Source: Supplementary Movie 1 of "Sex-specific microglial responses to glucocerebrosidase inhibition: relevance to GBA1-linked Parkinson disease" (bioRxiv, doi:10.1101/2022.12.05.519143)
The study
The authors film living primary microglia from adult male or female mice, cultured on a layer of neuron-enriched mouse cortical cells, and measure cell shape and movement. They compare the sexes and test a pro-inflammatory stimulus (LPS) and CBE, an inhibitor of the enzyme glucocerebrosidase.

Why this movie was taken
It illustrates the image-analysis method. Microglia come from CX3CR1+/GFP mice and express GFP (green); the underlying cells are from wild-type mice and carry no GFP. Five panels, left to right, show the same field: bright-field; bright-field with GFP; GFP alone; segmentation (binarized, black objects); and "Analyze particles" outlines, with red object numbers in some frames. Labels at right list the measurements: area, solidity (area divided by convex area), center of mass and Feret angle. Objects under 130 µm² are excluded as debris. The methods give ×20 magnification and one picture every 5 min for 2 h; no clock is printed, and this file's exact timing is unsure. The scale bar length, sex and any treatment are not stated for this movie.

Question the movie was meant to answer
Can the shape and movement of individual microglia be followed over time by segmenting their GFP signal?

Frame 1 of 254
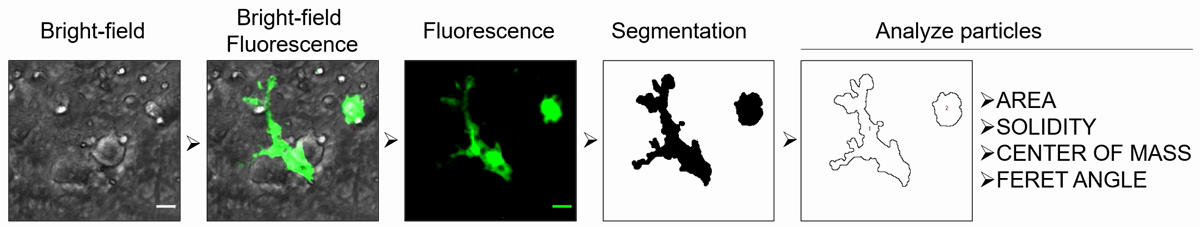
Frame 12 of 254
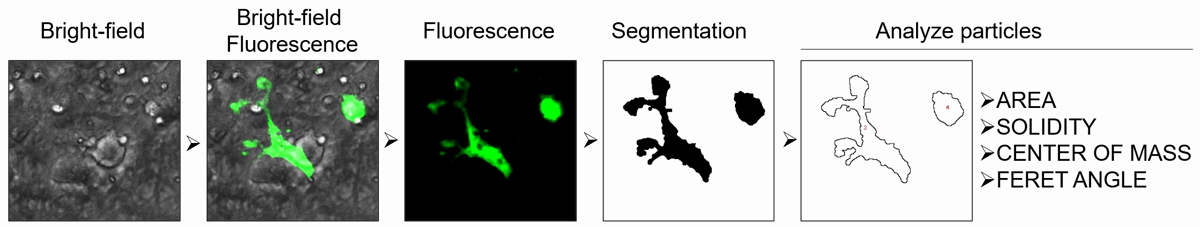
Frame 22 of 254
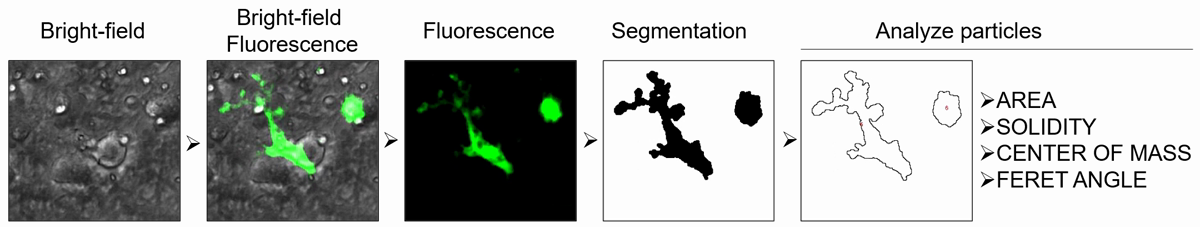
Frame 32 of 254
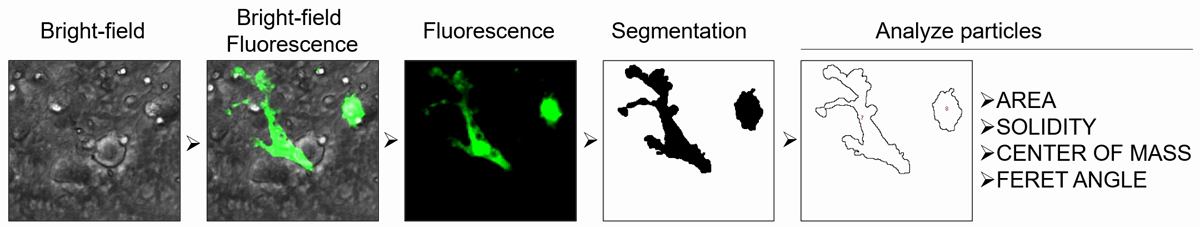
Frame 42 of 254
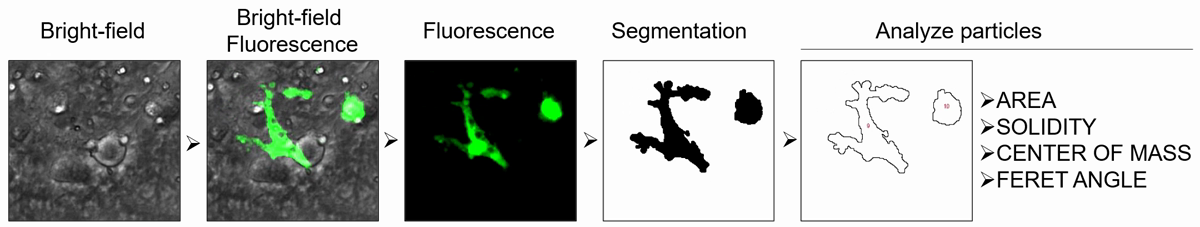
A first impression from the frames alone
One spot beside a refractile object keeps firing protrusions from the start, not only in the three late excursions. Seen: a side lobe or arm leaves the long process at nearly the same level in frames 1, 12, 22, 32, 52, 62, 77, 98, 113, 123, 133 and 143, with withdrawals to a stump or nothing between (frames 42 and 82). The earlier notes count three excursions from about frame 92, but the site appears active from frame 1 and falls silent only when the process retracts past it (frame 153 on). It seems fixed relative to the field while the soma moves. Established: microglial processes converge on damage, purines and debris. Inference: an external cue such as the object, or a fixed adhesion, may re-nucleate protrusion there. An intrinsic hotspot on the shaft would be expected to move with the shaft.

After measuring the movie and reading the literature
A microglial side arm that keeps its place
One microglial cell showed a side arm or stub at nearly the same place in its first eight pictures, beside a round grainy unlabelled body, but fresh restarts were no commoner there than elsewhere on the cell, so nothing shows that the object causes it.

The key tests first: no excess of restarts was found at this site, field could not be separated from shaft, and cause could not be tested. All counts for the object come from one cell and one object.

Microglia grow and withdraw side branches as they survey. The first reader proposed that one spot beside a bright object keeps starting new ones. The file holds 25 distinct pictures. A GFP arm or stub lies at nearly the same level in all of the first eight (SD 1.2 px), is missing in picture 82 and returns in 92. From 92 to 143 the signal is weak or broken: nubs, a spike, and dots on the object. The Segmentation panel joins broken pieces to the cell and makes the late arms look firmer. In 153 and 163 the process still reaches past the level but no arm is seen, contrary to the first reading.

The object was misread. It is a bright cap on a round, granular, GFP-negative body about 20 px wide that touches the shaft. The cap moves 1-12 px between pictures while beads stay still. Whether the body is dying is unknown.

Is the place fixed in the field? Relative to the soma it is clearly steadier (1.2 against 5.3 px in the strong pictures). But marks inside the cell disagree, one still and one moving, so the shaft itself may not have moved. The arm does not follow the cap over all 14 pictures (4.7 px), though that depends on the weak late ones; among strong pictures the figure is 2.1.

Is the spot special? Restarts there number 2-4, elsewhere 3-5, and a rotation null gives a median of 4-5. Occupancy exceeds the null at some settings but not at stricter thresholds, where the opposite flank, with no such object, is higher. In video2, 7 of 8 measured cells also keep persistent sites without excess restarts.

The simplest account is one long-lived branch fluctuating at coarse sampling (about 60%). Repeated contact with the granular body remains possible (about 20%). Extension, retraction and bulbous tips are known (PMC4553390), as are aborted or reversible contacts. The paper uses this movie only to explain its method; Figs 1-4 and the supplement show whole-cell measures and the layer's composition. Interest is low.

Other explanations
(1) The granular body invites repeated contact, about 20%. For: shaft abuts it and the arm crosses about its middle; GFP dots lie on the bright cap in 103, 113, 123, 143 and a tip reaches it in 183. Against: several early arms run beyond it (to columns 20-40); no cup or uptake; no arm in 153-163; restarts not raised.
(2) Intrinsic hotspot on the shaft, about 12%. For: shaft may have stayed still while the soma slid; comparable sites elsewhere. Against: position relative to soma and tip varies (SD 5.3 and 5.6 px, first 8); restarts not raised.
(3) The bright cap itself is the cue, about 5%. Against: over 14 pictures the arm does not follow it (SD 4.7). This rests on the weak late arms (7.2 px); in the 8 strong pictures the cap-relative SD is 2.1, so cap tracking is only weakly excluded.
(4) Display artefact, about 3%. Early arms are plain in raw GFP; late dots may partly be light scattered by the cap and the mask bridges gaps.

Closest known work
Nearest opened: PMC4553390 (keyword passages). Same: microglial filopodia-like and bulbous-tipped processes extend and retract over minutes. Differs: zebrafish in vivo, some with ablated neurons and engulfment. Left as new here: only that one arm stayed at one level beside a GFP-negative body in one cultured cell.
PMC9674339 (opened, passages): branches engulf apoptotic neurons; successful and aborted attempts; labelled setting, differs in outcome.
PMC12782555 (opened, passages): reversible envelopment of neurons without phagocytosis, 5-min imaging; whole-cell contact, not one arm.
PMC10820749 (opened, passages): glial contact before clearance of labelled dying cells.
PMC4167701 and PMC5015055 (search openings only, not opened): local protrusion cycles maturing filopodial adhesions in fibroblasts; microglia-spine contacts.
Searches covered titles and abstracts only.

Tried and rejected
- Treating frames as independent: only 25 pictures.
- Drift: beads move 1.5 px or less per picture.
- Bright cap as a stationary landmark: rejected.
- Site special by occupancy: not robust to threshold and radius, weaker than my first report said.
- Excess restarts: none at any of 12 settings. Persistence part of the test does detect the plainly visible right-hand arm (9/16); I had no planted restart control, so a small excess could be missed.
- Shaft registration by width profile: unreliable (r 0.1-0.9) and internal dark spots disagree.
- Automatic shaft tracing fails in 22 and after withdrawal; fixed windows used.
- Video2 scale-bar and frame-edge objects ignored; neighbouring cells could add some presence.
- The rotation null treats pictures as independent, so it tests persistence rather than cause.

